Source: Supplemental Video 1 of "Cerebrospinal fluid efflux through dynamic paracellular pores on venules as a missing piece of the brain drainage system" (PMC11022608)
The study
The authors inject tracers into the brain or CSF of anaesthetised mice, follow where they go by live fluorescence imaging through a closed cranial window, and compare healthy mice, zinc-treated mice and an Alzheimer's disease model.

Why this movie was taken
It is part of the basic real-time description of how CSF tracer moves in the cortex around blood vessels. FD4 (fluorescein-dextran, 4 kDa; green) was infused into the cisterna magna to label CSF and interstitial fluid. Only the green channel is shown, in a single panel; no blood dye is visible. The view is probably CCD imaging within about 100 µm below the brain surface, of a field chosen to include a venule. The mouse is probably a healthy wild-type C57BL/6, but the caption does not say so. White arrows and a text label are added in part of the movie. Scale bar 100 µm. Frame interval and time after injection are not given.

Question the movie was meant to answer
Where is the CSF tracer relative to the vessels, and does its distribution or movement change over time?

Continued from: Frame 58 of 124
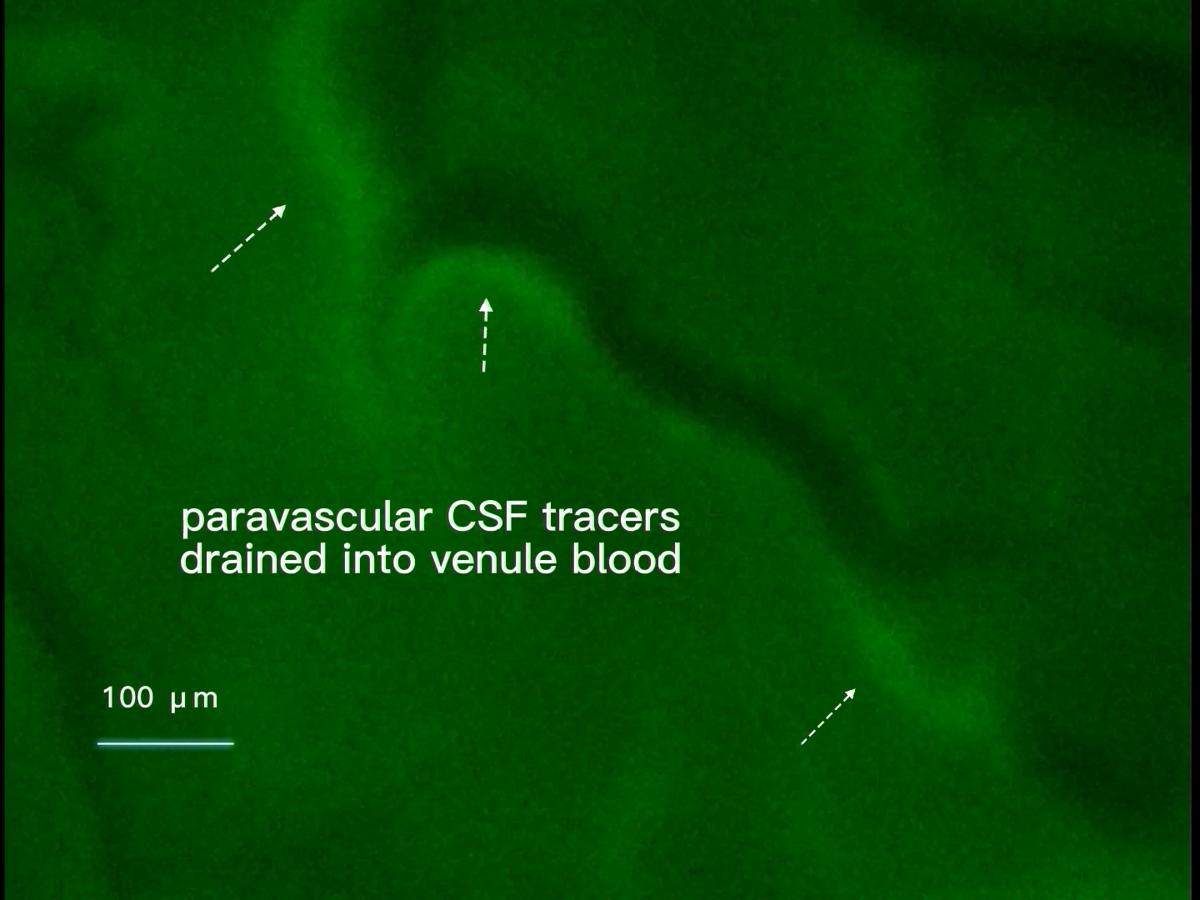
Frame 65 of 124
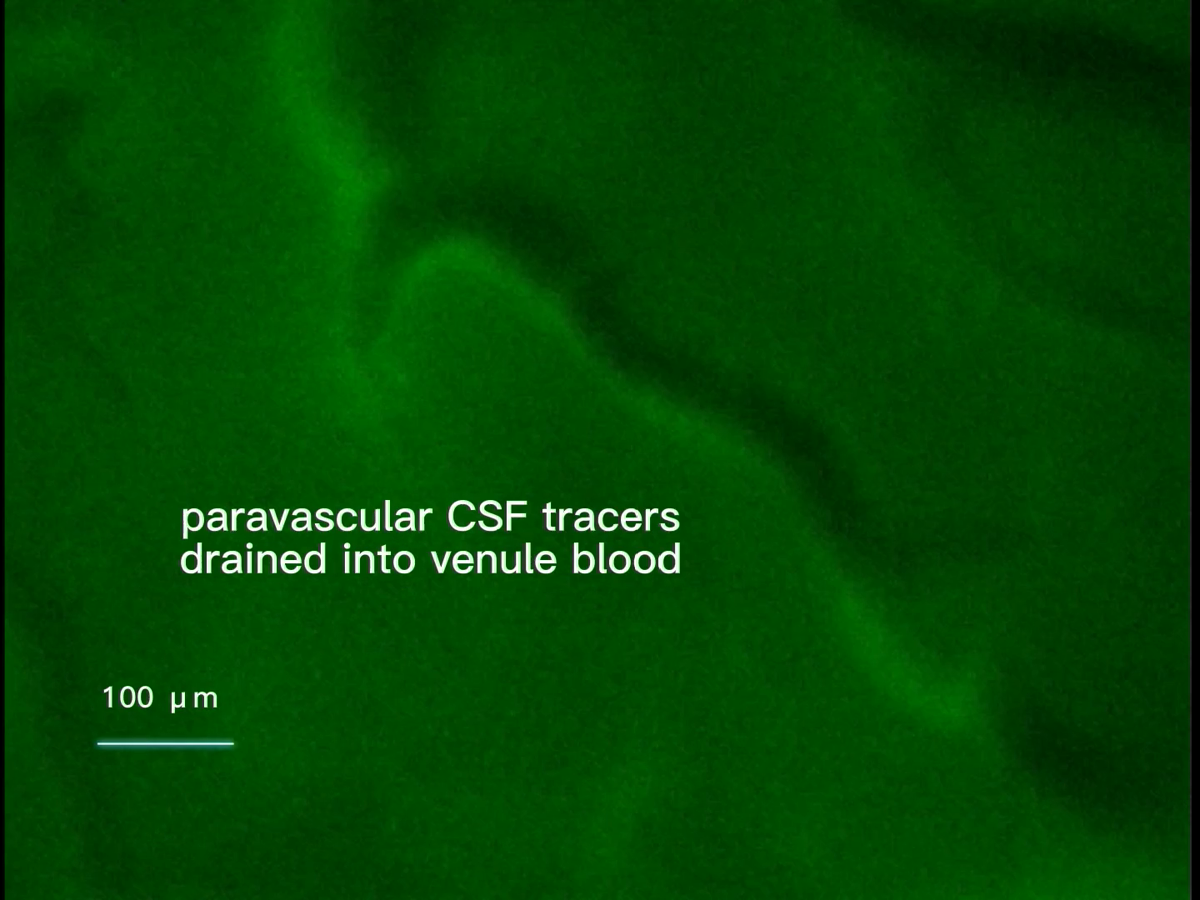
A bulge of FD4 travels along the venule's flank toward the patch. Over two exposures it leaves the arch's shoulder and spreads roughly 100 µm further along the rim, so the arch narrows and the tracer becomes a thinner, more continuous line. At the same time a second bulge appears on the band beside the dark cleft and moves the other way, away from the arch. The pocket at the patch thins into a curved strip with a small spur toward the vessel.

Tracer now appears to close around the cleft's blind end. The cleft is probably a small branch joining or diving from the venule, with tracer along both its walls. This supports the idea that band, arch and rim belong to one compartment.

Tissue and distant vessels stay still while the boundary moves, so local fluid or wall movement is more likely than a focus shift. The bulges could be paravascular fluid pushed along the wall, or the edge of a tracer-bearing stream carried by blood entering from the branch; without a blood dye these cannot be separated. The distal dark segment still carries no stream.

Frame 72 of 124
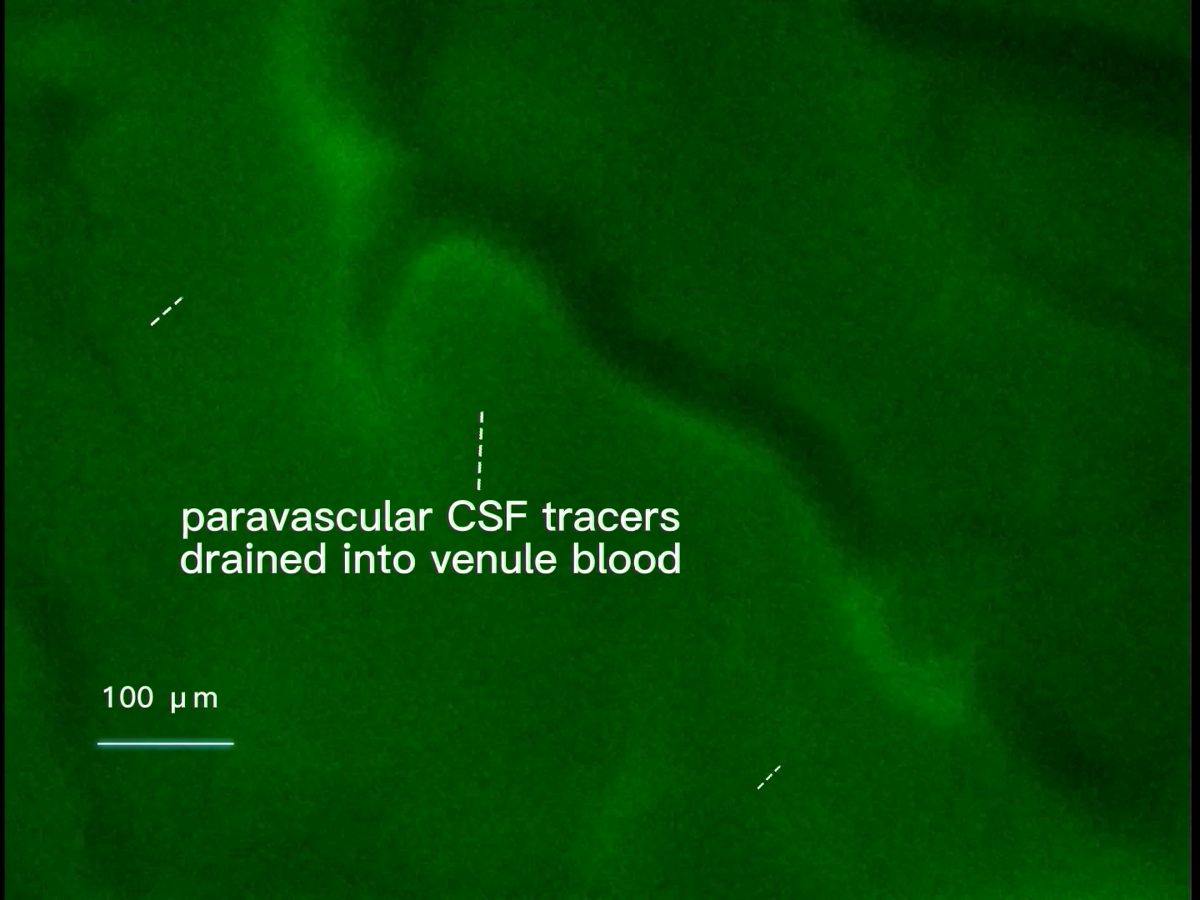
The two bulges of FD4 keep moving apart from the cleft, while tracer stays on the same flank of the venule. The one on the band gathers into a brighter knot and shifts further from the cleft, by about 15 µm over the two exposures. The one on the rim spreads another 25–30 µm or so toward the patch and fades as it goes. Behind it the arch broadens, the dark lumen curving over it becomes more distinct, and a new bulge starts at the crest.

At the patch the spur recedes, then the strip thickens and regains an uneven outline with a hint of two lobes, while the side branch opposite becomes harder to see. This partial return toward an earlier form argues against one-way loss into blood, and fits either a soft pocket or a fluctuating stream. The cleft stays dark between band and arch, consistent with a small branch. Tracer is therefore shifting along the vessel, but no stream appears in the distal dark segment, so drainage remains unshown. The returning dashes are annotation.

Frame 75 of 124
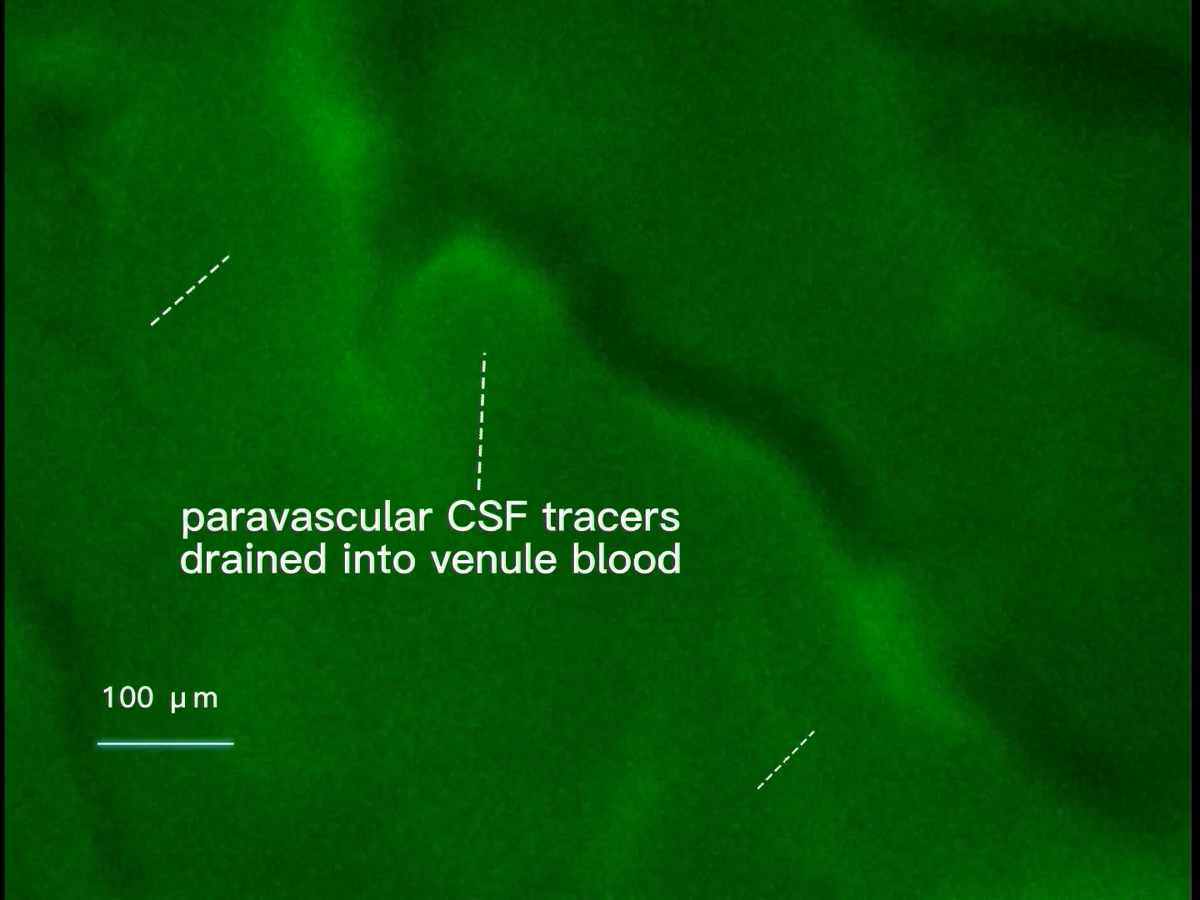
FD4 is redistributed again at the next exposure, and the tracer at the patch now spreads toward the lumen. The curved, faintly two-lobed strip becomes a broader, straighter body with a blunt spur reaching across the end of the dark segment, and its distal tip thins to a tail. This could be a perivascular pocket reopening over the vessel, or tracer-bearing fluid inside the lumen. No stream continues into the dark segment beyond, so entry into blood remains unproven.

The knot on the band moves nearly 20 µm further from the cleft and lengthens into a smoother sheath. The new bulge at the arch's crest shifts about 25 µm toward the patch, leaving the arch more peaked and the cleft shallower. Both therefore continue in the directions they were already taking. The whole field also brightens in this step, but blood-filled lumens gain as much as tissue does, so this is a change in illumination or camera background, not more interstitial FD4.

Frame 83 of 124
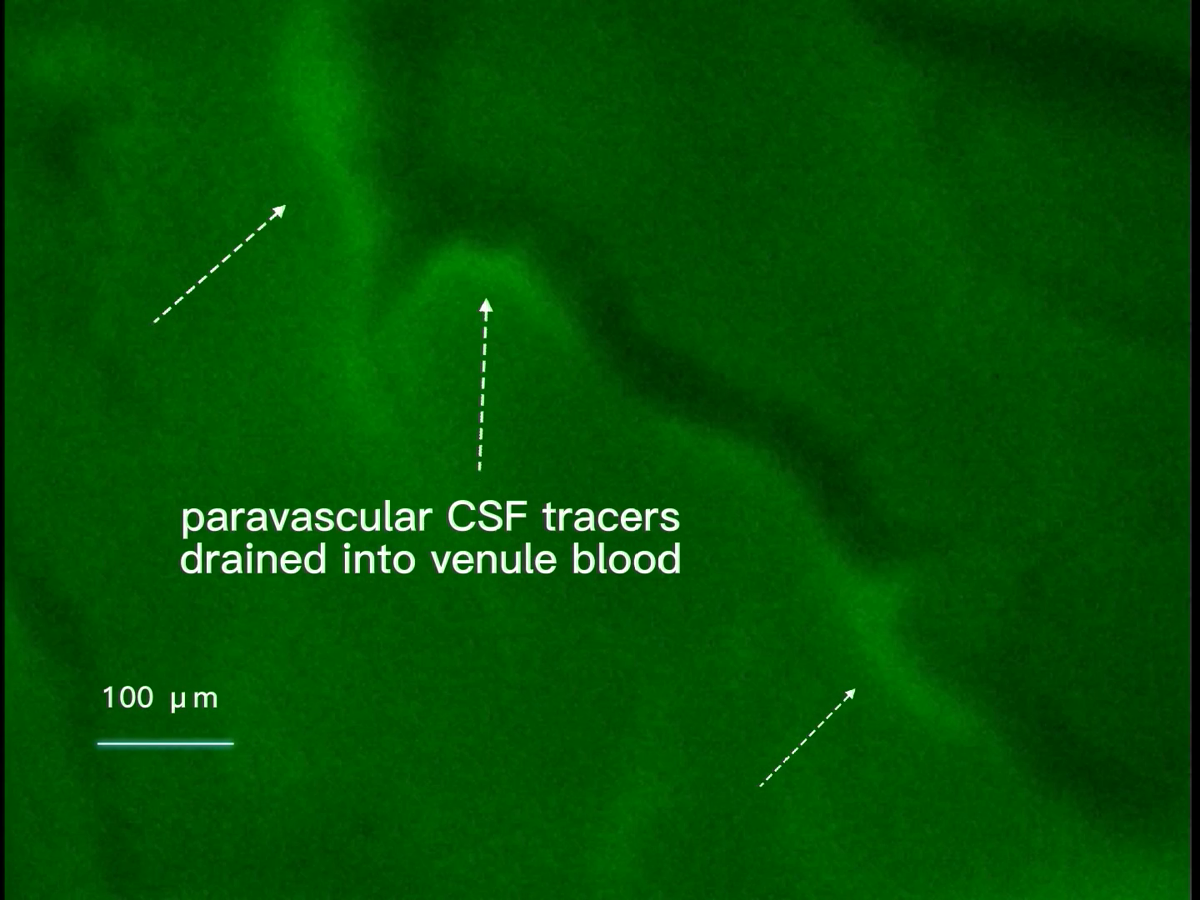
The tracer at the patch draws back again, reversing the spread toward the lumen seen before. FD4 returns in two exposures to a thin, curved strip along the venule's flank, leaving one small spur at the vessel junction.

Along the rest of the vessel the travelling pattern continues. The knot on the band moves a further 30 µm or so from the cleft and thins out. The bulge at the arch moves about 40 µm from the crest onto its vessel-side shoulder, which first sharpens the crest and then flattens it, while the cleft looks shallower.

The patch has now broadened and narrowed repeatedly, which fits a soft paravascular space or a fluctuating stream better than a pool emptying one way into blood. Slow vessel-wall movement, heartbeat or breathing could drive the bulges, but without frame times none can be identified, and regular sampling of a faster rhythm could even make the apparent direction misleading. FD4 remains on the same flank, and the distal dark segment still carries no tracer stream, so drainage into blood remains unshown.

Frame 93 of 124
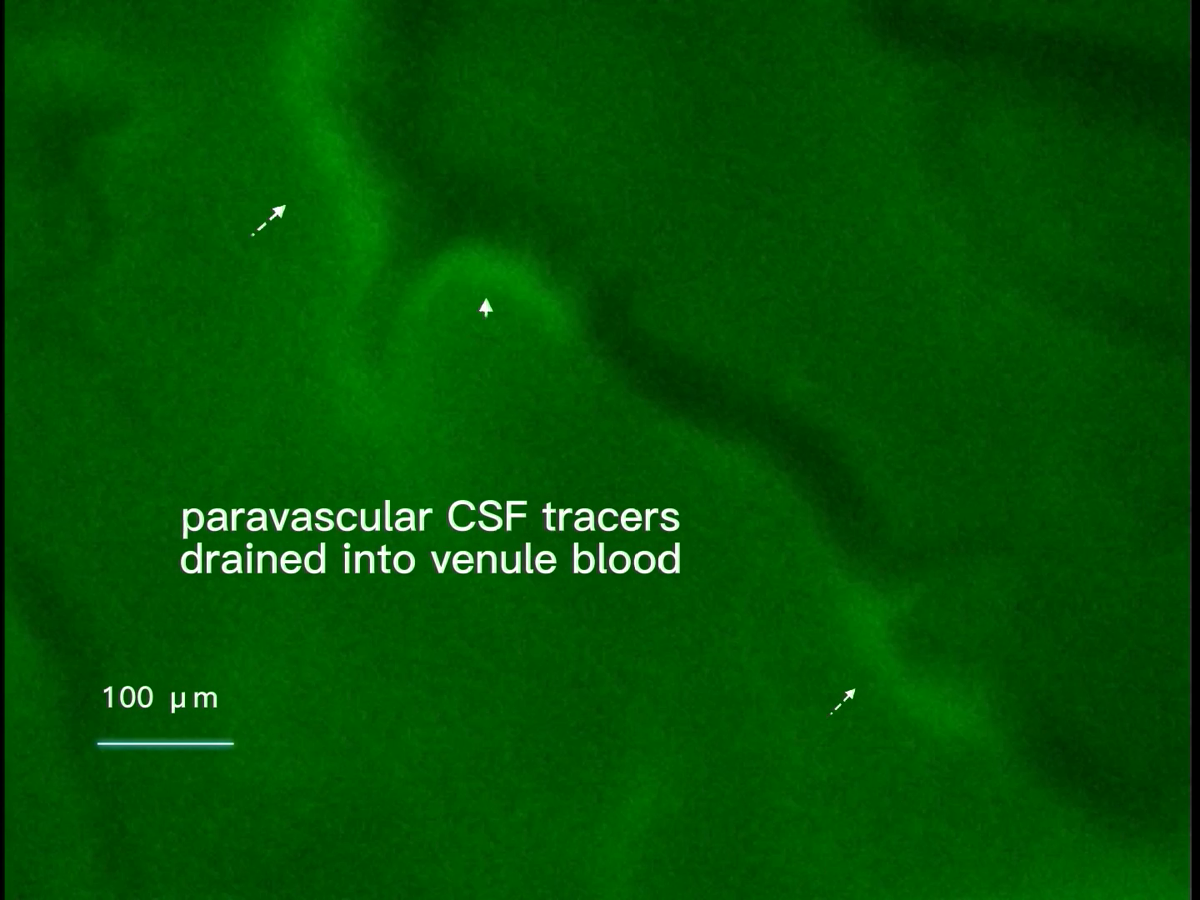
The tracer-filled space at the patch opens out again, so the narrowing seen before has reversed once more. The thin strip gains a broader distal foot and keeps its spur at the junction, with a dark notch between them, much like its earlier two-lobed form.

At the arch, the bulge of FD4 continues from the crest along the vessel-side shoulder, about 50 µm over three exposures. The arch therefore draws into a narrower peak, then its shoulder fills out, and it ends as a smooth hoop. On the band the older bulge thins out far from the cleft, and a new one forms beside it, so the pattern repeats. The cleft deepens, with FD4 again closing around its blind end, which revives the idea of a small branch lined on both sides by tracer.

The shoulder's swelling blurs the lumen edge there. It could be paravascular fluid pressing on the venule or tracer-bearing plasma along the inside of the wall, but the distal dark segment carries no stream, so drainage remains unshown.

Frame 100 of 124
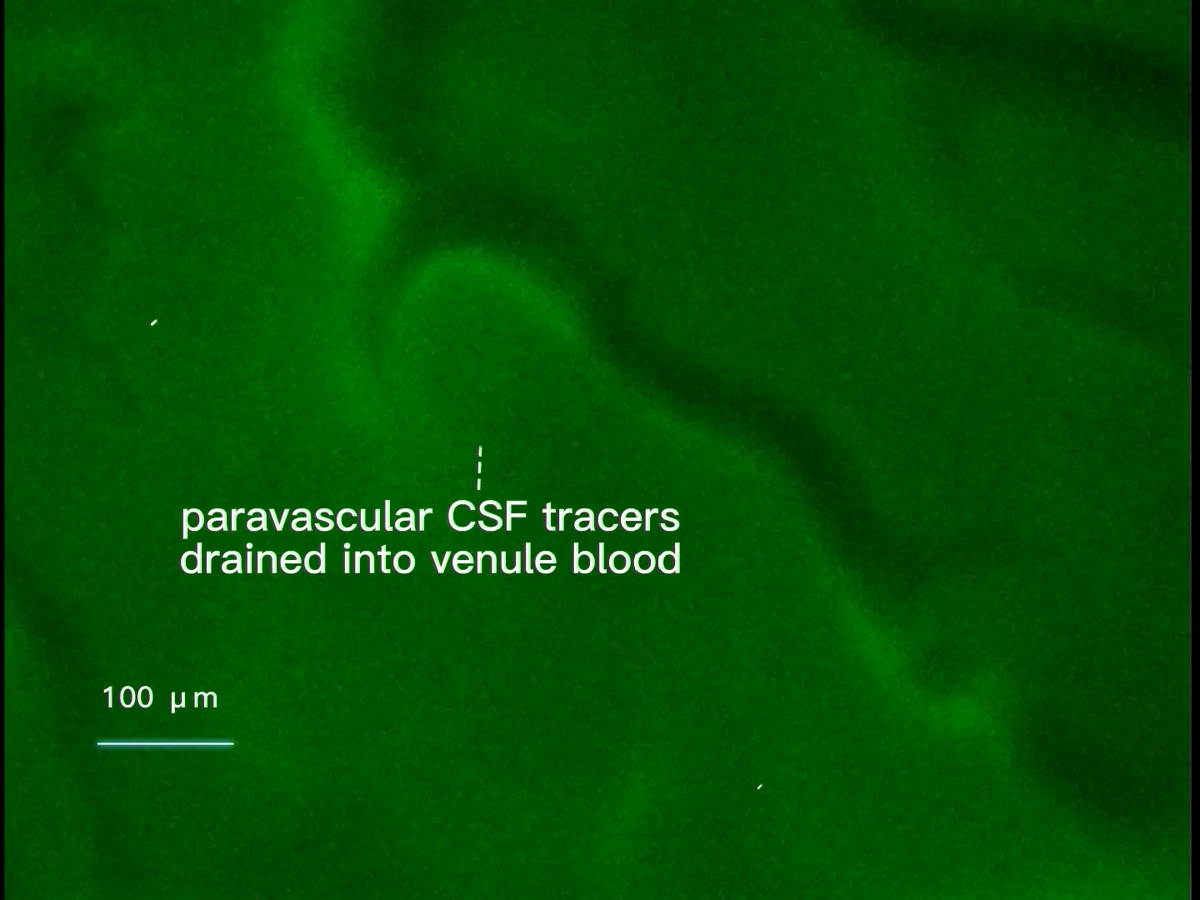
FD4 forms a broad hoop at the arch and a nearly continuous sheath along the venule's flank, as the travelling bulges move on. The one at the arch shifts about 15 µm further toward the patch, onto the far end of the shoulder, so the crest behind it sharpens into a narrow rim. The new bulge on the band grows into a knot and moves about 20 µm away from the cleft. The rim from arch to patch also becomes traceable, strengthening the case for one connected compartment.

At the patch, the spur at the junction disappears and FD4 collects at the distal end, where a bulge hooks partly around a small dark area and reaches across the venule's apparent path. This resembles the earlier distal displacement, so the patch too is repeating itself.

The haze at the arch's shoulder has not simply cleared: its tracer has shifted along the vessel, which makes out-of-focus fluid a poor explanation. Whether it runs inside or outside the wall is unresolved. The hook at the patch could include intraluminal tracer, but no stream continues beyond it.

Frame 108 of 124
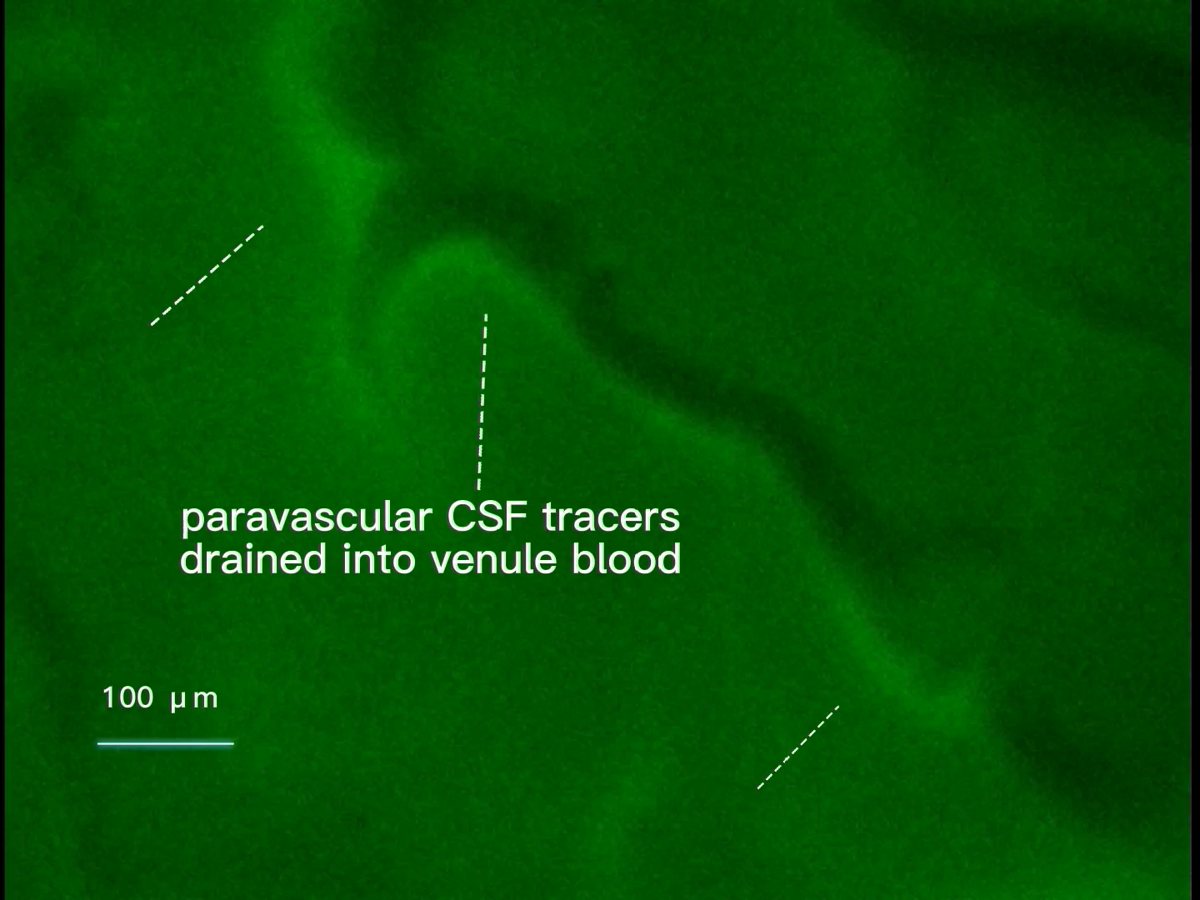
The bulge of FD4 from the arch runs on along the venule's rim, and tracer ends up as a thinner, more connected line on the same flank. Over two exposures the arch narrows and the rim toward the patch becomes brightest midway, about 90 µm beyond the bulge's last position. This looks like tracer, or the deformation that displaces it, passing along the vessel. On the other side of the cleft, the knot on the band moves about 20 µm farther away.

At the patch, the small dark area that the bulge had partly enclosed opens into the neighbouring dark region, leaving a curved strip, which then thins to a hook with a small spur.

The dark cleft beside the arch deepens, with tracer lining both walls toward its blind end. Its return in much the same place supports a real small branch, and the two bulges moving apart from it suggest that pressure or flow from this branch could drive them. The hook's retreat leaves no tracer stream in the distal dark segment, so it gives no direct sign of tracer entering blood.

